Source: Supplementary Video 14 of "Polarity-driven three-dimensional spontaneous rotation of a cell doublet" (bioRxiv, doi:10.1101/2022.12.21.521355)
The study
The authors embed MDCK II cells (dog kidney epithelial line) in a thin layer of Matrigel near the coverslip, so that a single cell divides into a pair of adhering cells (a doublet). They use live imaging, perturbations and physical simulations to ask how cell shape, cell movement and the distribution of force-generating proteins are related.

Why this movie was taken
To follow myosin in one sample before and after a cell division. No drug, laser ablation or optogenetic activation is mentioned for this movie. Cells express MRLC-GFP, a tagged myosin regulatory light chain, shown in grey; brighter means more myosin signal. There is no separate marker for cell-cell junctions or nuclei. Single panel, 42 frames; the printed clock (hh:mm) runs from 00:00 to 06:50, which fits about 10 min per frame. Scale bar 5 µm. Whether each frame is one optical plane or a projection is not stated.

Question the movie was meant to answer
Where is myosin found before, during and after division, and does its distribution change over time?

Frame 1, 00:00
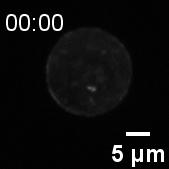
The system is a single MDCK II epithelial cell held in Matrigel, seen through its myosin regulatory light chain. This light chain is part of non-muscle myosin II, whose filaments pull on actin. In the cortex beneath the membrane, that pull creates tension that rounds the cell and resists deformation. In animal cells generally, RhoA activation at the equator in anaphase concentrates myosin into a contractile ring that splits the cell. The daughters can then adhere through cadherins, and myosin could be redistributed between their new contact and their free surfaces. The movie asks where myosin sits through this sequence, and whether each daughter ends up with an even or lopsided cortex.

For now the cell is undivided and nearly spherical, about 18.5 µm across, with no furrow. MRLC-GFP forms a thin, weak cortical rim, only slightly stronger along one flank, over a dim cytoplasmic pool, so no strong cortical polarity is evident. The brightest signal is a compact, off-centre cluster about 2 µm long inside the outline. It could be an internal actomyosin structure, a midbody remnant or a probe aggregate; one marker cannot decide. The roundness fits mitotic rounding, but a suspended interphase cell in soft gel can look similar, so the cell-cycle stage remains open.

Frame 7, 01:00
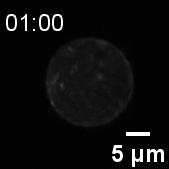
The cell is still a single undivided sphere about 18.5 µm across, and its cortex has no strong axis, although small myosin patches keep returning to one flank. MRLC-GFP patches brighten and fade between 10-min time points, at up to about twice the rim level. A spot appears on the same flank at 00:10, 00:30, 00:40 and 00:50, joined at times by other patches, including a stronger arc on the opposite side at 00:40; only at 00:20 does the brightest patch lie well away. By 01:00 these have faded, leaving a faint rim with a few weak foci inside that favoured flank. Probably local actomyosin clusters assemble and disperse within minutes at a slightly preferred region of cortex, although a focus shift could also move them in and out of view. The outline never indents, so no patch produces visible constriction.

The internal cluster was gone by 00:10, which makes a stable aggregate or midbody remnant less likely unless it left the focal plane. An hour of roundness without a furrow weakens the case that the cell was already in mitosis at the start, though a slow or late entry remains possible.

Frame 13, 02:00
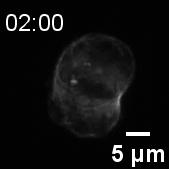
The cell is now dividing. MRLC-GFP marks a sharp notch in one flank, with a faint line running inward from it between a large lobe and a smaller one, as expected for a contractile ring closing. The transition is quick: at 01:50 the cell was still round and unfurrowed, and by 02:00 it is about 22 µm long. No matching bright notch appears on the opposite flank, so the furrow may be closing from one side or be tilted to the image plane. The inner line could be furrow membrane or the first daughter contact.

Before this, cortical myosin rises in two steps: the rim becomes more even and about 40% brighter by 01:20, then reaches about twice its starting level at 01:30–01:50, in broad arcs that by 01:40 settle along one flank. The deep cytoplasm does not brighten to match and the cell is slightly larger, about 19 µm across. That favours mitotic recruitment to the cortex over a focus change, and fits the cortical myosin accumulation and 10–30% swelling known from other mitotic cells [PMC7423972]. With furrowing only now, the roundness in the first hour was probably interphase. A dim bulge on the smaller lobe, poor in myosin, may be a bleb.

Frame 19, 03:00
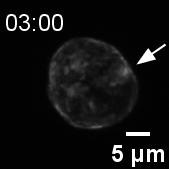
Cytokinesis has given way to a compacting doublet whose furrow myosin gathers at one side of the daughters' boundary, then appears deep inside the pair before returning toward the surface. At 02:10 two rounded lobes meet between opposing clefts. MRLC-GFP forms a dense band about 6–7 µm long running inward from one cleft, while only a thin line marks the rest of the boundary. This weakens the earlier idea of one-sided furrowing, since both sides are now indented. The bright cleft lies on the opposite flank from the 02:00 notch, so myosin was redistributed around the ring or the dividing pair reoriented between frames.

By 02:20 the strong signal is an irregular cluster several micrometres across, too broad for a midbody alone; it is probably ring remnants plus newly recruited cortical myosin. At 02:30 its core lies only about 1–2 µm from the pair's centre, and by 02:40 it has shrunk to small foci. Meanwhile the clefts fill out and the pair becomes nearly round, probably because cadherin adhesion and tension at the free surfaces widen the contact. No bright line crosses the pair at 03:00, suggesting little myosin along most of the contact.

At 02:50 a dense focus lies near the surface, and by 03:00 it has advanced about 25–30° clockwise and dimmed. The rest of the pair shows a similar turn, so rotation may have begun, although reassembly or focus changes remain possible. Weaker arcs develop on the opposite surface.

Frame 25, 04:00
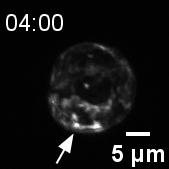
The doublet is now rotating clockwise while it rebuilds a strong, lopsided actomyosin cortex. MRLC-GFP is weak at 03:10, but two surface patches are already visible, roughly 115° apart. By 03:20 both have brightened into arcs and advanced about 35–45° together, which favours turning of the pair over independent reassembly. The leading arc then breaks into weak foci. The trailing arc lies where the growing domain is traced from: patches in one daughter at 03:30, a bright surface strip at 03:40, then dense foci and curved fibres at 03:50. The leading patch is a plausible remnant of the furrow cluster, which would make the new domain a separate assembly behind it.

The domain moves clockwise by a quarter turn or slightly more between 03:40 and 04:00, mostly in the last 10 min. The apparent boundary between the daughters also goes from roughly upright to roughly transverse. That supports whole-doublet rotation, although the cluster's changing shape means myosin is also being remodelled.

By 04:00 a strong surface strip faces a much weaker arc near the opposite pole. Off-centre contractile clusters in the two daughters could generate opposing traction and torque, but these frames do not show cause. An inner curved band may be contact myosin or cortex around a myosin-poor nucleus, so the contact may no longer be as myosin-poor as at 03:00.

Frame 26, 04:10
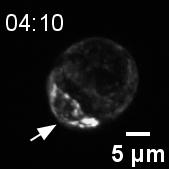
The doublet is sharpening its myosin asymmetry and probably still rotating clockwise. The myosin-rich domain now has a clear outline: the outer cortex and an inner line studded with foci enclose a small lobe of one daughter. That inner line, transverse at 04:00, has become oblique, so the lobe has turned from the underside toward the flank. It is probably the daughter contact or cortex beside it; the lobe's small profile suggests a tilted boundary cut obliquely.

The brightest myosin did not travel with the lobe. The 04:00 strip, with foci at both ends, has condensed into a dense cluster about 4 µm long where the inner line approaches the free surface, on the lobe's trailing side if it is rotating. Cortical flow, local recruitment or a focus change could explain this. The opposite arc has largely faded, so the opposing-cluster torque idea lacks support in this frame.

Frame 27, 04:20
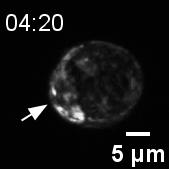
The doublet is probably still turning clockwise, and its dominant myosin cluster now moves with it. The dense cluster has shifted about 30° around the pair, and the apparent inner boundary of the small lobe has swung from oblique toward upright. The cluster stays at the lobe's trailing corner, so this step fits whole-doublet rotation better than sliding of myosin along a stationary cortex.

The cluster ends abruptly beside the other daughter's thin, weak rim, suggesting that it lies mainly in one daughter, at the edge of the contact. Myosin is also being redistributed: a second dense patch has formed along the free cortex, with a separate bright focus farther toward the leading side, while the foci along the inner line have blurred into a weak patch. Local recruitment or cortical flow could do this, though tilt or a focus change could also hide the contact line.

Only a faint streak remains on the opposite flank, so paired opposing clusters are still not evident. The outline stays nearly round, about 19 µm across, so this lopsided myosin causes no obvious local constriction.

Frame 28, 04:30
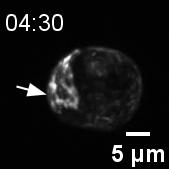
The small lobe is opening its dense myosin cluster into a cortical network while the doublet keeps turning clockwise. The trailing-corner cluster has given way to foci joined by fibres 1–2 µm apart, bounded by the free cortex, the nearly upright inner line and a row of foci across the trailing side. Meanwhile, MRLC-GFP has strengthened at the leading end, where only a weak streak lay before. Filaments may have dispersed and reassembled, or flowed along the cortex. A tilt that brings the lobe's cortex face-on into focus could also reveal a mesh previously seen edge-on.

A faint patch in the myosin-poor part of the pair, outside the bright lobe, advances by roughly 30–40°, and the whole pair fits a turn of about 20°, so rotation has not paused. The lobe's own landmarks lag: its outer-flank focus advances only about 10–15°, if it is the same focus, and its leading end hardly moves. Myosin in the lobe is therefore being remodelled while the pair turns.

The network stops sharply at the inner line, and the rest of the pair stays dim, supporting confinement to one daughter, though a patch edge within one cell could look similar. The pair is slightly flatter, with no furrow.

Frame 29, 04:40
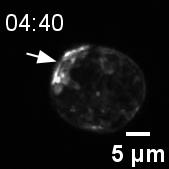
The myosin-rich domain is condensing against the free surface while the doublet turns clockwise by about 25–30°. The open network seen at 04:30 is largely gone: MRLC-GFP now forms two bright surface strips, one with a dense focus, leaving only a thin inner meshwork and a dim tongue. The domain's trailing edge and the faint patch in the rest of the pair both advance about 25–30°, and the leading end only slightly less, about 20°. Whole-doublet rotation therefore accounts for most of the movement, and the change from mesh to strips is added to it, probably by cortical contraction, flow or filament turnover. A tilt carrying the mesh out of focus could look similar.

The domain's nearly straight inner line has become a concave edge following the surface. This weakens its earlier reading as the daughter contact; it may instead have been the limit of a cortical patch.

Small weak foci appear on the opposite flank and underside, far too faint to count as a matching cluster. The doublet stays round without a furrow.

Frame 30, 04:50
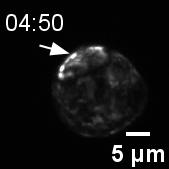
The doublet keeps turning clockwise by roughly 25–30°, carrying its myosin-rich cap as a unit. Both ends of the cap advance by about 20–25°, and the faint patch in the rest of the pair by about 30°. This matched motion of cap and myosin-poor interior favours whole-doublet rotation over cortical flow, although one marker cannot exclude some flow.

Actomyosin is also being reorganised inside the cap. The trailing surface strip has resolved into two dense foci at the rear corner and a third farther forward, and fine fibres run beneath it roughly along the surface. The foci may be local contractile clusters pulling on this network.

The leading end now bends inward beside a shallow dip before the neighbouring weak rim. With the faint band reaching inward from the rear corner, this outlines a small lobe again, so a tilted daughter contact becomes more plausible than it seemed at 04:40. The rest of the pair shows only weak, diffuse patches, and no matching opposite cluster.

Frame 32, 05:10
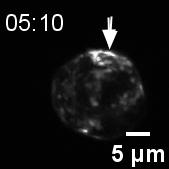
The doublet keeps turning clockwise, now with a small myosin cluster developing opposite the main cap. The cap's trailing corner advances about 55–60° over 20 min and its leading end roughly 35–40°, so the cap also shortens, probably by local contraction or filament turnover. The opposite focus, only a faint rim streak at 04:50, advances about 20° per 10 min in the same sense. Structures at opposite poles moving together strongly favour whole-doublet rotation over cortical flow around a stationary pair.

At 05:00 MRLC-GFP outlines a lens-shaped network about 10 µm long, and the surface tapers toward it. By 05:10 its trailing corner has condensed into a dense wedge of foci and fibres, while the neighbouring myosin-poor flank is flattened. Cap tension could cause this deformation, although tilt could contribute.

My earlier dismissal of opposing clusters now needs softening: a second one is emerging, still much smaller, so unequal paired forces are possible but not demonstrated.

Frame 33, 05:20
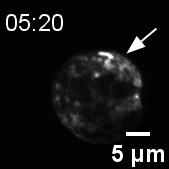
The doublet probably keeps turning clockwise while its myosin cap spreads and its small opposite cluster disperses. The cap's trailing corner advances about 10–15° and its leading end about 25°, so the shortening seen by 05:10 has partly reversed. MRLC-GFP at the rear has condensed from a dense wedge into a surface bar about 3 µm long with a short inward stalk. Ahead of it lies a weaker, finely fibrous network. Filaments may be flowing or assembling forward, though tilt could also bring more of the cap's face into focus.

The bright opposite focus is reduced to weak streaks and patches, so the second cluster I described as emerging did not persist here, and continued turning would not need two strong clusters at every moment.

The formerly flattened trailing flank is rounded again, consistent with relaxed local tension. Just beyond the cap's leading end, a focus and inward band sit at a shallow dip, possibly the daughter contact's edge.

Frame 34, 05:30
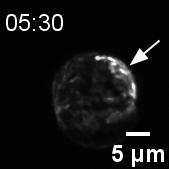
The doublet is strengthening its myosin cap while it keeps turning clockwise by about 20°. The cap's leading end advances roughly 15–20°, and the surface and whole pair best fit about 20–25°; this broad agreement favours rotation of the pair. The cap's extreme rear barely moves, so the bar is now a longer, beaded strip, probably because filaments assemble behind it or the strip is stretched.

In the network ahead, MRLC-GFP has condensed from a weak mesh into bright surface segments and inner fibres. Local recruitment or clustering would explain this, which favours assembly over simple spreading at 05:20, though focus could contribute.

The cap again stops at the shallow dip, and the dimmer inward band beyond it has turned with the pair, supporting a daughter-contact edge there. The opposite flank keeps only a thin rim and small streaks, so asymmetry has increased. The pair is also narrower, about 17 by 19–20 µm, perhaps from cap tension or tilt.

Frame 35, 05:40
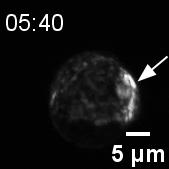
The doublet turns clockwise again by about 25–30°, much as in the last interval, and carries its myosin cap with it. The cap's leading end advances about 25°, and the dim inward band beyond it by a similar amount. This shared motion, seen deep inside as well as at the surface, favours whole-doublet rotation over cortical flow. The cap's rear gains more, about 40–45°, because its beaded tail has gone.

Within the cap, MRLC-GFP has condensed into a dense surface bar about 3.5 µm long, followed by a weaker fibrous strip. The fine inner network has become a diffuse patch, probably through filament clustering and turnover, though tilt could blur it.

The cap now ends where weak myosin patches give way to a darker region along a nearly straight, transverse edge. That strengthens the case for a daughter contact there, with the cap in one daughter. A small streak on the opposite rim is still much weaker, so the lopsidedness persists.

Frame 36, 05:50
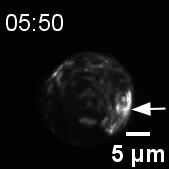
The doublet keeps turning clockwise at about 30° per 10 min, and myosin is strengthening again opposite the main cap. Measured about the pair's centre, the dense surface bar and the opposite streak each advance about 30–35° and the cap's leading end about 25°. The weak patch bordering the darker region turns the same way, though perhaps less. This agreement across opposite poles again favours whole-doublet rotation over cortical flow.

Within the cap, the diffuse patch beneath the bar has resolved into foci around a dim centre, forming a loop about 3 µm wide, while the leading strip has loosened into oblique fibres ending in a focus. Filament clustering and turnover probably drive this, though a slight tilt could also reveal new detail.

The opposite streak has lengthened to about 6 µm, with a faint inward branch. The second cluster that dispersed at 05:20 therefore seems to be intermittent rather than simply lost. It remains weaker than the cap, so unequal paired forces are plausible but unproven.

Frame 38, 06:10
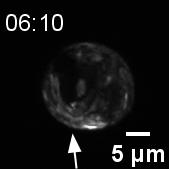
The doublet is turning somewhat faster while its myosin cap spreads ahead. The dense bar advances clockwise by roughly 30° by 06:00 and 60° more by 06:10, the elongated inner patch swings from nearly transverse to upright over the same 20 min, and the whole pair fits about 35–50° per 10 min. This agreement between surface and interior favours whole-doublet rotation over cortical flow alone.

The cap's leading end gains far more, about 140°, so the myosin-rich domain is also being remodelled. At 06:00 a second bright arc lies ahead of the bar; by 06:10 it has loosened into parallel fibres following the surface, while the bar flattens against it. Forward filament assembly or cortical flow could do this, though tilt could bring more of the cap into focus.

The cap's front does not cross into the myosin-poor sector that bordered it at 05:40–05:50; it still stops at that sector's rear edge. The sector itself turns clockwise with the pair, about 50° and then 45°, while shrinking from nearly a third of the outline to a narrow wedge. It may be part of the other daughter or cortex outside the focal plane, so tilt or spreading of myosin could narrow it. The opposite streak has faded, and the streak now trailing the bar is probably separate, so opposing clusters remain intermittent.

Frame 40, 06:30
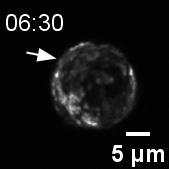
The doublet keeps turning clockwise quickly, and myosin reappears opposite the main cap. By 06:20 the inner patch has swung about 65–70°, the whole pair fits about 40°, and the myosin-poor wedge has advanced about 35°. Between 06:20 and 06:30, a cap focus, a focus almost directly opposite and the inner patch near the centre all advance about 45–65°. This agreement among separate landmarks supports whole-doublet rotation, although the pair is now changing too much between frames for the overall pattern to give one firm angle.

The cap is also being rebuilt. Its brightest bar advanced only about 20° by 06:20, lagging the interior. By 06:30 the dense foci have opened into a broad inner mesh, with another bright strip at the trailing end. The strip lies where rotation alone would not have carried the bar, so myosin was probably recruited or flowed rearward, although tilt could expose new cortex. The myosin-poor wedge is no longer distinct, so myosin now rings most of the surface in view.

The opposite cluster becomes a narrower surface focus with a beaded tail, so opposing clusters recur but remain unequal. A new notch at the leading end of the myosin-rich side may mark the daughter boundary, but no continuous contact line confirms it.

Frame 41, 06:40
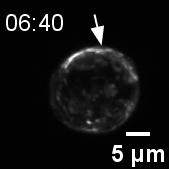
The doublet is probably still turning clockwise while its myosin cap reorganises from a deep mesh into a thin cortical arc. The cap's abrupt leading edge lies about 65–70° ahead of the 06:30 notch, close to the previous step. The central patch, if it is the same structure, advances only about 35°, so the shared motion is less exact than before.

The cap's rear moves much farther, about 125°, and MRLC-GFP has left the lower flank for a nearly continuous strip along the free surface. Rotation alone cannot explain this. Filaments probably disassembled at the rear and assembled or flowed forward, although tilt could hide the mesh by showing the cortex edge-on.

The opposite focus and its beaded tail have given way to a dim patch and small foci near the far pole, so the opposing cluster has weakened again and asymmetry has grown. The cap stops sharply beside myosin-poor cortex, where the notch would have been carried, modestly supporting a daughter boundary there. The outline remains round.

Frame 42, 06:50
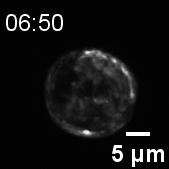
The doublet probably turns clockwise more slowly while its myosin cap contracts into beads and the opposite cluster returns. The cap's rear advances about 45° but its leading end only about 20°, so the arc shortens from roughly 130° to 100°. The central patch, if it is the same structure, moves about 30°. Turning of 20–30° plus local contraction or rear filament disassembly would explain this.

MRLC-GFP has broken from a nearly continuous strip into dense surface foci above a hazy inner network, suggesting clustering, though tilt could contribute. Opposite the cap's rear, a compact bright focus with weak tails forms on the surface, barely displaced from the earlier weak streak there. It was therefore probably recruited locally rather than simply carried round.

Over the movie, myosin goes from weak, shifting cortical patches to the division furrow, then to a persistent, lopsided cap with an intermittent, smaller opposing cluster. That pattern accompanies rotation, but these frames do not show that it drives it.

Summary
Non-muscle myosin II pulls on cortical actin, so its location indicates where tension could be generated. The single round cell first had a weak rim with patches that came and went within 10 min, often on the same flank, and no strong axis (00:00–01:00). Rim myosin began to rise at 01:20 and had about doubled by 01:30, probably with mitosis, then marked the furrow at 02:00. After cleavage, a dense band lay at one cleft (02:10), on the opposite flank from the 02:00 notch; its cluster appeared near the pair's centre at 02:30 and near the surface again at 02:50. By 02:40 the pair had compacted into a near-sphere, probably through cadherin adhesion, and myosin weakened by 03:10.

A surface arc visible by 03:20 grew, from 03:30, into a strong cap, probably mainly in one daughter. It was remodelled repeatedly between bars, meshes and foci, but asymmetry lasted to 06:50. Meanwhile, surface and interior features turned clockwise together, probably from about 03:00 and at roughly 30° per 10 min (about half a turn per hour) up to 06:20. The agreement is clearest at 04:20, from 04:40 to 05:10 and from 05:40 to 06:20, and favours whole-doublet rotation; no such turning was evident before division. The cap's centre travelled about 130–140° from 04:50 to 05:50, and probably nearly 300° in the next hour, though remodelling contributed to that shift. A smaller opposing cluster came and went.

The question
The movie answers this partly. Myosin distribution clearly changes. Before division it is a weak cortical rim with transient patches (00:00–01:10), becoming more even at 01:20 and much brighter from 01:30. During division it concentrates at the furrow (02:00–02:10). Afterwards it lies near one cleft, passes through the pair's interior, weakens, and from 03:30 forms a persistent, lopsided cap at the free surface (04:10, 04:50, 05:50), sometimes with a smaller cluster roughly opposite (05:10, 05:50, 06:30, 06:50). Most of the presumed contact appears myosin-poor. In other doublets of this study that carry an E-cadherin marker, bright myosin clusters lie beside the ends of the contact and are often unequal, so a similar position is plausible here. Without junction or nuclear markers, the assignment of clusters to daughters is uncertain, and unstated optical sectioning leaves focus effects possible. One sample cannot show that myosin drives rotation.

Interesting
1. The densest myosin often lies at the cap's trailing end (04:10–04:20, 05:00–05:20, 05:50). Contraction there might pull cortex rearward and generate traction. My confidence is moderate for the position and low for the function. Fast volumetric imaging with a junction marker, plus local myosin inhibition or activation at either end, would test it.

2. The opposing cluster is intermittent and weaker than the cap. If each daughter makes its own cluster, rotation might tolerate unequal, fluctuating forces. I am fairly sure of the intermittency in these images, but not that it is real in three dimensions. Myosin totals per daughter, correlated with angular speed, would test this across many doublets.

3. Two surface patches about 115° apart at 03:10 turn together to 03:20. The leading one is a plausible remnant of the furrow cluster and breaks up; the cap grows from the trailing one. That favours a new assembly over direct inheritance of furrow myosin. My confidence is low, because focus could hide other remnants and 10-min sampling leaves identities uncertain. Photoconvertible MRLC, with midbody and polarity markers, would distinguish inherited from newly recruited myosin.

